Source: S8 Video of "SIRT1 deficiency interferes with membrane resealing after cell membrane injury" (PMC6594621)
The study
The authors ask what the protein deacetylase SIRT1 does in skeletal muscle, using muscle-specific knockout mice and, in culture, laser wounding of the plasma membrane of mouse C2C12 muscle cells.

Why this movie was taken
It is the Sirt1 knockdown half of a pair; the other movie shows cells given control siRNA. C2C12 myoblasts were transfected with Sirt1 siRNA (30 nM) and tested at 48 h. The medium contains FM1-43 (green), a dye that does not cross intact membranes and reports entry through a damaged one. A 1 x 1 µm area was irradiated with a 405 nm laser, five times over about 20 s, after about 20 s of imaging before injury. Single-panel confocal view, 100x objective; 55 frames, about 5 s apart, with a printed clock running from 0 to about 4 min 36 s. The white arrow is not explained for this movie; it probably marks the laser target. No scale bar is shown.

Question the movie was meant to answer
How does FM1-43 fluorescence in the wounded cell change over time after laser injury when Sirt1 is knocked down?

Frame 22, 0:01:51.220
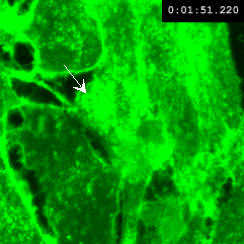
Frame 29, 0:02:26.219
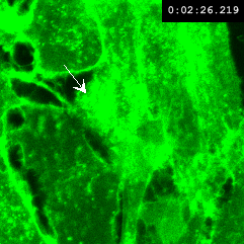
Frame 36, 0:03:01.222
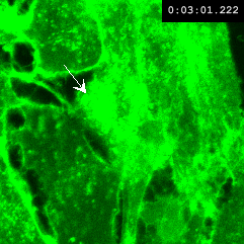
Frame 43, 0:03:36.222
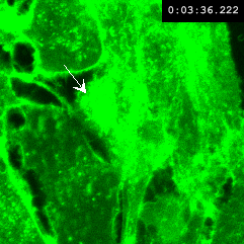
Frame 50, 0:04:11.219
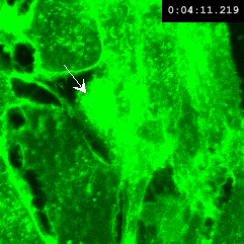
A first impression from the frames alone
Rings and curved tubules emerge in distant cytoplasm minutes after a local wound. Before injury this cytoplasm is smooth. From about 1:51 to 2:21, small rings, commas and curved tubules appear, then persist and become crisper. FM1-43 may simply be revealing existing ER or mitochondria. Alternatively, calcium or osmotic load may be swelling and fragmenting them far from the hole. The contrast comes after general filling of the region begins (about 0:56), so a shape change on top of dye arrival is possible. Identity and shape change are inference.

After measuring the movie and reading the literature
Wound dye lights tubules; some become rings
After a laser wound, dye entering a muscle cell lights up small tubules well away from the hole, and in the one close-up cell where such tubules could be followed they became clubbed, beaded and ring-like over a few minutes.

What cannot be tested comes first. These movies carry no organelle marker, no calcium-free wound, no permeabilised but unwounded cell and no dye-matched control. Identity, cause and any role of SIRT1 stay open.

The first reader's observation holds. In S8 a smooth strip of the wounded myoblast, about 62 pixels from the arrow tip, gains hooks, S-curves and small rings. Line content rises from 0.54 to 1.53, while four uninjured areas change by roughly a quarter or less, and neighbours drift no more than 0.2 pixel. A first curve is faint by frames 15-17.

Dye reaches the cell in order, from frame 7-9 near the wound to frame 22 at the top; fine structure then rises clearly in the three farthest of nine strips. Closer strips stay flat or lose texture as they saturate. The simplest reading is that FM1-43 inserts into membranes already present; binding to internal membrane is the stated basis of the assay. S8 cannot resolve a later shape change.

Of six wounded cells viewed, one per movie, all four that filled with dye show tubules, commas or rings (S8, S10, S4, S3) and neither dye-poor cell does (S7, S9). The forms therefore go with dye entry, which is also what makes them visible. The PBS cell S3 shows some, so they are not peculiar to knockdown.

A tube-to-ring change could be followed in one cell only, S10. There, lit tubules are long and thin at frames 11-19, then club, bead and form rings. Measurement supports this only partly: two of five hand-picked tubules end clearly wider, two widen and narrow nearly back, one hardly changes. A regional size measure rises after frame 17 but ends close to its pre-injury value, and rises slightly in dye-poor S9 too. The cell retracts and two of three membrane positions blur late. I keep the change of form as likely, and drop any claim of general swelling.

Threads turning to beads favour mitochondria, with ER second, on shape alone.

The source plots whole-cell brightness. Fig 3 shows ring-shaped bodies, described as vesicles; the passages read mention no tubule stage. Wound-induced rounding of mitochondria at a distance is known in worm epidermis, and fragmentation is known in injured mammalian cells. What is left is a caution from one close-up cell: some rings read as repair vesicles may be older tubular organelles that changed shape. Reporter-labelled cells would decide.

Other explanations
A) Dye unmasking only, no shape change: sufficient for S8 (about 60%); about 15% for S10, where already-lit tubules change form.
b) ER tubules vesiculating: about 25%; for, FM1-43 binds internal membranes in general; against, separate unbranched threads rather than a polygonal net. No marker test.
c) Endocytic or repair vesicles (the source's reading): about 15%; against, in S10 long tubules are seen before rings, and away from the target.
d) Focus, retraction or out-of-plane motion: about 5% for S8; about 20% as a contributor to S10 widths, since 2 of 3 membrane positions blurred late.
e) Display clipping making rings: about 3%; S10 has no saturated pixels.
f) Light or dye toxicity, or general motion, rather than wound calcium: not excluded. Against a strict wound-influx cause, some bright rods in dye-poor S9 also shorten (by eye).

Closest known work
Nearest opened: PMC7044169 (passages read): laser or needle wounding turns tubular mitochondria round within 50-70 um over 5-10 min in C. elegans epidermis; also U2OS scratch and zebrafish fin; calcium and MIRO-1 dependent. Same: thread-to-round change within minutes, at a distance. Differs: mitochondrial reporters, no FM dye, other tissue.
PMC9712903 (review, passages read): reports Horn et al. 2020, DRP-1-dependent fragmentation after focal membrane injury in mammalian cells, and Horn 2017 in injured muscle cells. Those originals were not opened.
PMC7432481 (passages read): FM1-43 brightens by binding internal membrane after laser wounding of myoblasts; this covers the staining step.
PMC9468153 (same group's follow-up, passages read): repeats the vesicle reading; no mitochondrial passage returned.
PMC7225088 (abstract opening only): Drp1 in Drosophila wound healing.
Left as new: only that public FM1-43 movies of wounded C2C12 cells contain a tubule stage before the rings (one cell), and the doubt this casts on calling all rings repair vesicles.

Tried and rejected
S8 cv contrast (8.6 -> 10.9%): too blunt. Automated width fitting in S10: no output; an earlier scale script failed. So the only widths are five hand-chosen profiles, a selected sample. Regional scale rejected as proof: falls then rises in S10, S3 and S4, ends near or below its pre-injury value (S4 6.16 -> 4.89 -> 5.67; S3 5.85 -> 5.07 -> 6.06), and rises slightly in S9. S10 blobness 0.232 before, 0.175 at frame 17, 0.247 at end: same caution. Searches for FM1-43 labelling mitochondria and for ER vesiculation after laser wounds gave no direct match.

